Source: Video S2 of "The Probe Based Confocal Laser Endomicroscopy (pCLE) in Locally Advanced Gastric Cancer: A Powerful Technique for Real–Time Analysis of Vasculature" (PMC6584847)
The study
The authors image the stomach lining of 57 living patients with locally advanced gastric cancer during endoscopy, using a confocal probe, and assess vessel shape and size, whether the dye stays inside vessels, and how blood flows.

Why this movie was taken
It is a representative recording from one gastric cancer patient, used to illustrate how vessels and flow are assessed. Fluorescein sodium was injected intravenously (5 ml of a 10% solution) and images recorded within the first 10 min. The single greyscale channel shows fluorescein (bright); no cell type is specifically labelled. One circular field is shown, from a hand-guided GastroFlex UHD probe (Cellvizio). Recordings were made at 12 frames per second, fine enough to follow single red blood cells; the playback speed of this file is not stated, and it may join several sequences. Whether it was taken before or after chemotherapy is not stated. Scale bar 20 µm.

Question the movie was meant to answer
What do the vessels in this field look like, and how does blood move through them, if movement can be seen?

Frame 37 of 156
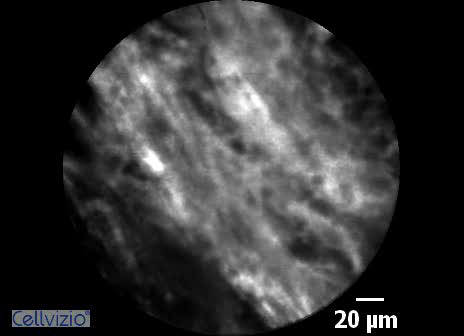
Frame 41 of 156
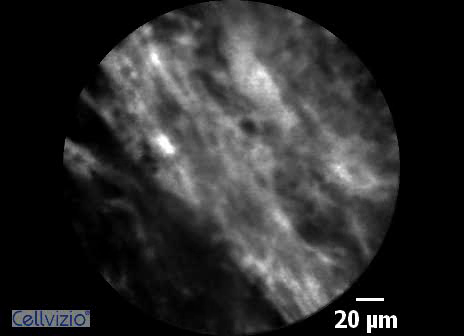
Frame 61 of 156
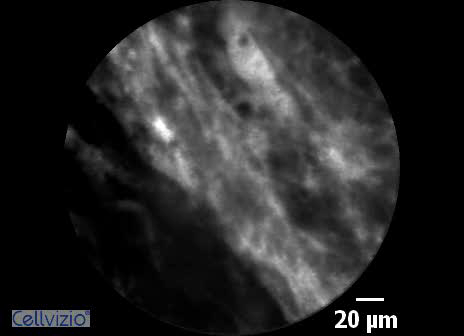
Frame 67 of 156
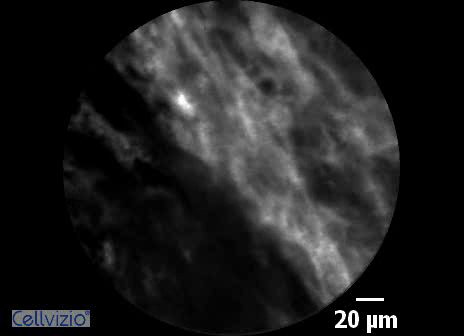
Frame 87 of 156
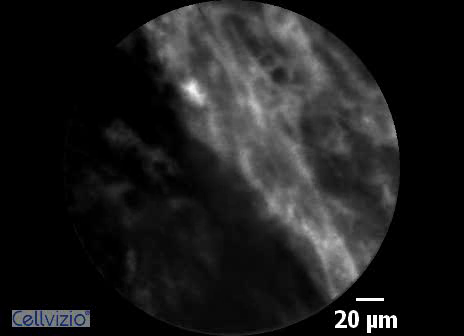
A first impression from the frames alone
One dark body goes to and fro inside the wide band against a fixed tissue reference. Seen: a dark body about 7 µm across appears in the band, moves about 10 µm closer to the resident cell, pauses, then backs away about 9 µm and a further 4 µm or so. Over the same images the resident cell and the compact bright patch keep their spacing within about 1-2 µm. It is clearly nearer the resident cell at frame 58 than at frames 61-62. Established: oscillating blood flow is a recognised defect of tumour microvessels, but aberrant flow is rarely reported in gastric cancer. Inference: this is a single cell in a slack, low-pressure lumen. The tissue makes a brief sideways swing in the same interval, so breathing or probe pressure may be pumping the fluid.

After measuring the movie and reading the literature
Cell may go to and fro in tumour vessel
In five successive images from one stomach-cancer patient, a dark blood-cell-sized body lies first further back, then about 9 µm deeper, then back again inside a dye-filled channel; it is probably one cell in directionless flow, which is what the authors say this movie shows, but only three of the five images match well enough to be called the same cell.

The test that the claim most needs, proof that one cell is seen throughout, passed in three of five images and failed in two. The file stores every image twice, so the event at frames 55-64 is five images, once, in one band, in one patient. The body at 57, 59 and 61 matches itself at 0.95-0.98, as well as or better than 95% of unrelated dark-blob detections; at 55 and 63 it resembles the middle image no better than an unrelated blob does. An automatic search likewise separates the body from empty lumen in only the middle three.

What is seen is still real movement of something. In a dye-filled band about 20 µm wide, a dark body of 6-7 µm lies 50 µm from a fixed neighbouring cell, then 42, 42, 49 and 52 µm. Four patches of the adjacent wall agree with each other within 1 µm, while the body's position along the axis goes -8.6, +0.9, 0, -6.3, -11.3 µm. The reader's refuting case of motion with the walls is excluded, as is dirt on the probe. If only the images of secure identity are used, a pause and one backward step of 6.3 µm remain; the forward step depends on image 55.

I favour one blood cell going to and fro at about 55%. Its positions cluster and none of the seven preceding images contains such a body, but the clustering is weak if the lumen is short (p 0.11 for 40 px), and fainter marks at frames 33, 37 and 39 hint that cells recur there. Different cells passing between images is the main rival, at about 33%.

The cause is untested. The band end brightens as the body comes closest, but so, to a lesser degree, do the mid band and the right-hand control, and the lumen end does not move; a focus change fits equally. Five points cannot show a link to breathing or probe pressure, there is no record of either, and no marker identifies the band as a blood vessel.

The source paper already presents this movie as abnormal flow and describes an 'erratic non-directional cell stream'. All six figures were viewed; Figure 2 labels a still that looks like frame 9 as defective flow, but none shows this event or any trajectory. The group's earlier paper reports the same kind of defect. What is left as new is a measurement of one short event. Video S1 was checked only by eye. A longer steady recording with respiration and probe force would be needed to go further.

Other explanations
Different cells crossing the section in successive images: about 33%. For: sampling near 0.08 s cannot follow capillary-speed flow; appearance links only 3 of 5 images; weaker marks (19-27% depth) near the same site at 33, 37, 39 and none at 35 suggest a favoured crossing site. Against: one body per image, clustered positions, close match of 57-59-61.
Focus or tilt change moving the section through a fixed object: about 10%. For: band end, mid band and right control all brighten together, slight widening, the field later fades. Against: resident cell matches at 0.98-1.0 across the images and walls at 0.96-1.0.
Tissue drift, stretch or scan distortion: about 2%; wall scatter about 1 px.
Probe dirt: excluded, raw y is 37, 50, 51, 40, 30 px. Duplicated frames reduce sampling but do not create motion.
Lymphatic or gland lumen: not excluded; changes what flows, not the positions.

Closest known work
Nearest: PMC6584847 (opened), this movie, labelled abnormal flow, with an erratic non-directional cell stream stated in the text. Left as new: only the measured positions of one event in five images.
PMC5575283 (passages opened): same group and method, gastric and rectal cancer, discontinuous and defective flow; no cell trajectory in the passages read.
PMC10224831 (passages opened): linitis plastica, no aberrant flow.
PMC7925603 (passages opened): human peritoneal tumours, more non-functional vessels, lower velocity; no reversals in the passages read.
PMC2033835 (abstract only): mouse tumours, red-cell flux varies over minutes; not single cells.

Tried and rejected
Drift or stretch: ten tissue patches tracked, rejected. Identity by appearance with unrelated-blob and body-free controls: passes for 3 of 5 images, fails for 55 and 63. The first template match had also failed there (0.74, 0.73). Coupling to tissue swing: five points, not interpretable. Filling of the band end: brightness rises but not only there, end does not move. Earlier passage at 33-39: weak marks, not trackable. Vessel at right in 13-23: pattern changes, no individual followed. Video S1 only by eye. Searches for to-and-fro or probe-pressure reversal gave nothing closer.

